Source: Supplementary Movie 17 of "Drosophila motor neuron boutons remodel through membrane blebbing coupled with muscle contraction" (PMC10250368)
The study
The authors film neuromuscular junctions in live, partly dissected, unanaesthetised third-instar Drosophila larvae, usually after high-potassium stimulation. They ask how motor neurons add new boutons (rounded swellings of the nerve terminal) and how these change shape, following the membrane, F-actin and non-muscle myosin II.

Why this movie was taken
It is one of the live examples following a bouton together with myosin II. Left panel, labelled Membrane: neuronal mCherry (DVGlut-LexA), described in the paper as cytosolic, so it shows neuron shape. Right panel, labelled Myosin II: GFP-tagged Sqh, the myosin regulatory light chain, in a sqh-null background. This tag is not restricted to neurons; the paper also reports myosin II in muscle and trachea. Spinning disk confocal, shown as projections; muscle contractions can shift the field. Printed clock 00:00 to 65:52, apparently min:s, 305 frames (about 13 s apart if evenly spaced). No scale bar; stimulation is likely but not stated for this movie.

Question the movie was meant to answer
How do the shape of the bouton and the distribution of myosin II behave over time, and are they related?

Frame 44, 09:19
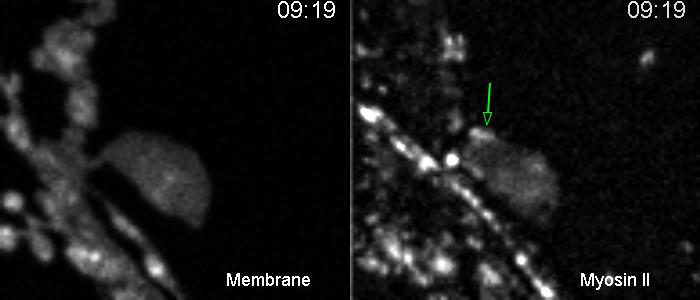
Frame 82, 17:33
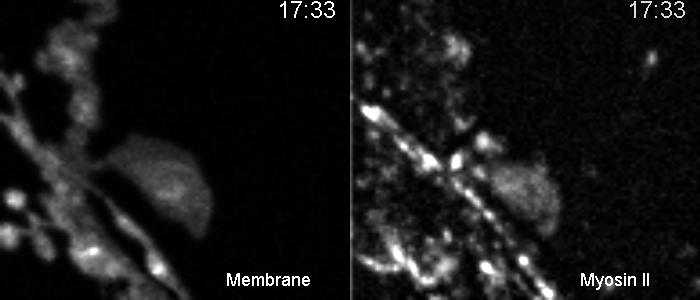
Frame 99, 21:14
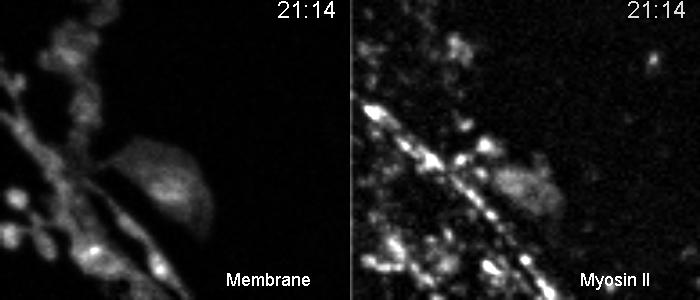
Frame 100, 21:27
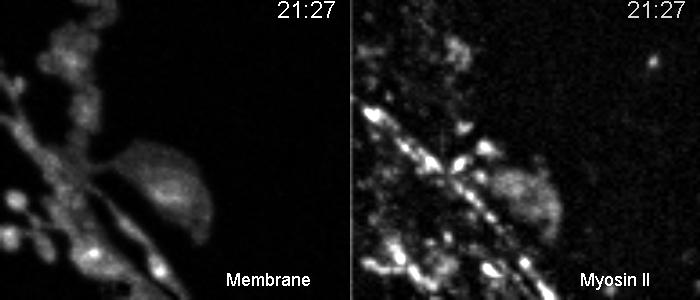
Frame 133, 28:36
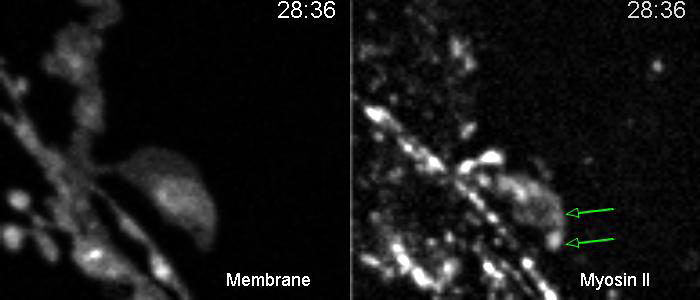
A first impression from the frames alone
Three separate myosin foci around the bouton's base converge and merge into one rod, as a constricting collar might. Seen: besides the shoulder focus and neck spot followed in the notes, a third Sqh-GFP spot lies on the opposite side of the base, clear by about frame 53. It persists and approaches the other two. It lies just under the fused two-lobed focus at frame 200, is a side lobe at frames 252 to 278, and is no longer separate by about frame 287 to 296. The notes describe the late 'bent lobe' but not its origin as an independent focus. Over the same period the base narrows and the neck lengthens. Inference: three spots closing on one point could be parts of a collar or partial ring of cortical actomyosin seen in projection, which would draw the base down into a neck. Independent cortical patches coalescing would look similar.

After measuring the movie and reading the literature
Myosin spots close in on bouton's narrowing base
In one fly motor-neuron bouton, three myosin spots at its base draw closer together as the whole bouton thins; two join into one rod while the third comes alongside and mostly fades, and whether myosin causes the thinning was not tested.

What cannot be tested comes first. There are no z-stacks, the myosin tag is present in all tissues, and no movie here blocks myosin during shrinkage. Whether the spots form a ring, lie in the neuron's cortex or cause its change of shape is therefore open. Everything positive rests on one bouton; 0 of 2 other myosin movies show it, but their boutons do not visibly shrink.

In that bouton three myosin spots sit at the base: neck, shoulder, and a smaller one facing a myosin-rich process. The third is already faint in the first frame. Their separations fall from 48, 41 and 29 pixels at frame 5 to 22, 20 and 21 at frame 155. After that the shoulder-third and neck-shoulder distances level off at 22-26 and 18-24 pixels, while neck-third falls to 14 by frame 265. Neck and shoulder spots join as the gap between them fills, partly hidden by loss of focus. The third becomes a side lobe and then mostly disappears while the summed base signal drops by about 40% and the nearby process by about 10%. Thus two join and the third draws near and fades; a three-way merger is not shown.

The base does not narrow specially. By frames 203-250 widths are 0.57-0.76 of their early values along the whole bouton, with length nearly unchanged and the neck drawn out. The spots close slightly more than the local width then (0.55), but not later (0.53 against 0.53-0.59). Spots carried by a contracting cortex, or riding passively on a thinning bouton, explain this better than a collar. Rigid rotation alone cannot bring so wide a triangle this close.

One exploratory result favours a collar: a faint band links shoulder and third spot in frames 1-17, stronger than all 600 comparison lines, and weaker in frames 18-32. It is absent from mCherry and undetected from frame 33. I chose the line after seeing the band, and a first, contaminated comparison was not significant.

The source paper already presents this bouton as myosin accumulation leading to shrinkage, and its kymographs show neck and shoulder bands growing together. The third spot and early band were not found in what I opened. Merging myosin spots are known from yeast contractile rings and a myosin collar at a neck from Hydra nematocysts.

Verdict: a real, partly published event in one bouton, a new case of a known kind. The collar is a small remaining possibility.

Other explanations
(a) Passive riding on a bouton that thins for another reason (volume loss, stretch), about 30%: for, uniform width loss, length nearly unchanged, neck drawn out, no late excess closure; against, slight excess closure at f203-250 and N-S joining.
(b) Constricting collar or partial ring at the base, about 7%: for, an early S-T band; against, no preferential base narrowing, band undetected from f33 while most closing follows, N not shown to lie on it.
(c) Myosin outside the neuron (muscle, glia, haemocyte), about 6%: for, Sqh-GFP is in all tissues and late foci lie 1-5 px outside the mCherry edge; against, foci move with the bouton edge. The nominal panel offset limits this test to a few px.
(d) Rigid rotation as sole cause, about 2%: the early triangle (about 45/40/32 px) has a smallest altitude of about 28 px, below which no projection can bring its longest side; observed longest side is 22 px at f155 and f265. The margin is only about 2 px at f205-225 (26 px), and the argument assumes the same fixed points are followed.
(e) Focus or display artefact: cannot explain the approach up to f125, but limits every intensity claim and how T ends.

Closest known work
Nearest: PMC10250368, the source (opened in part): same bouton, same clustering with shrinkage. Left as new: a third base spot that approaches and fades, pairwise distances, uniform rather than base-specific thinning, and an exploratory early band.
PMC9618044 (opened in part): in isolated fission-yeast contractile rings without turnover, myosin II becomes punctate and neighbours move together and merge; same kind of coalescence, different system and a proven ring.
PMC10014300 (opened in part): myosin II collar at the neck of the Hydra nematocyst tube; similar geometry, no merging foci in the passages read.
Not opened, abstracts only: PMC4932180, PMC11467475 and PMC8714119, myosin clusters in cytokinetic rings; PMC2853426, myosin II at the larval NMJ and vesicle mobility.

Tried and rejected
First segmentation joined bouton to arbor before about f118: discarded. First tracker collapsed spots onto one lobe after f200: reseeded. Automatic panel registration failed (-15, 19 px): nominal 350 px offset used, so margin distances are good to a few px. Phase-correlation drift included bouton signal: not used. First chord null (p=0.16-0.37) let chords cross bright foci: replaced after seeing its result (an intermediate script crashed). Not run: lead-lag of myosin against narrowing (clipped foci); 3D tracking, neuron-only Sqh and myosin perturbation (no data); measured tracking in Movies 15 and 16 (inspected by eye only).

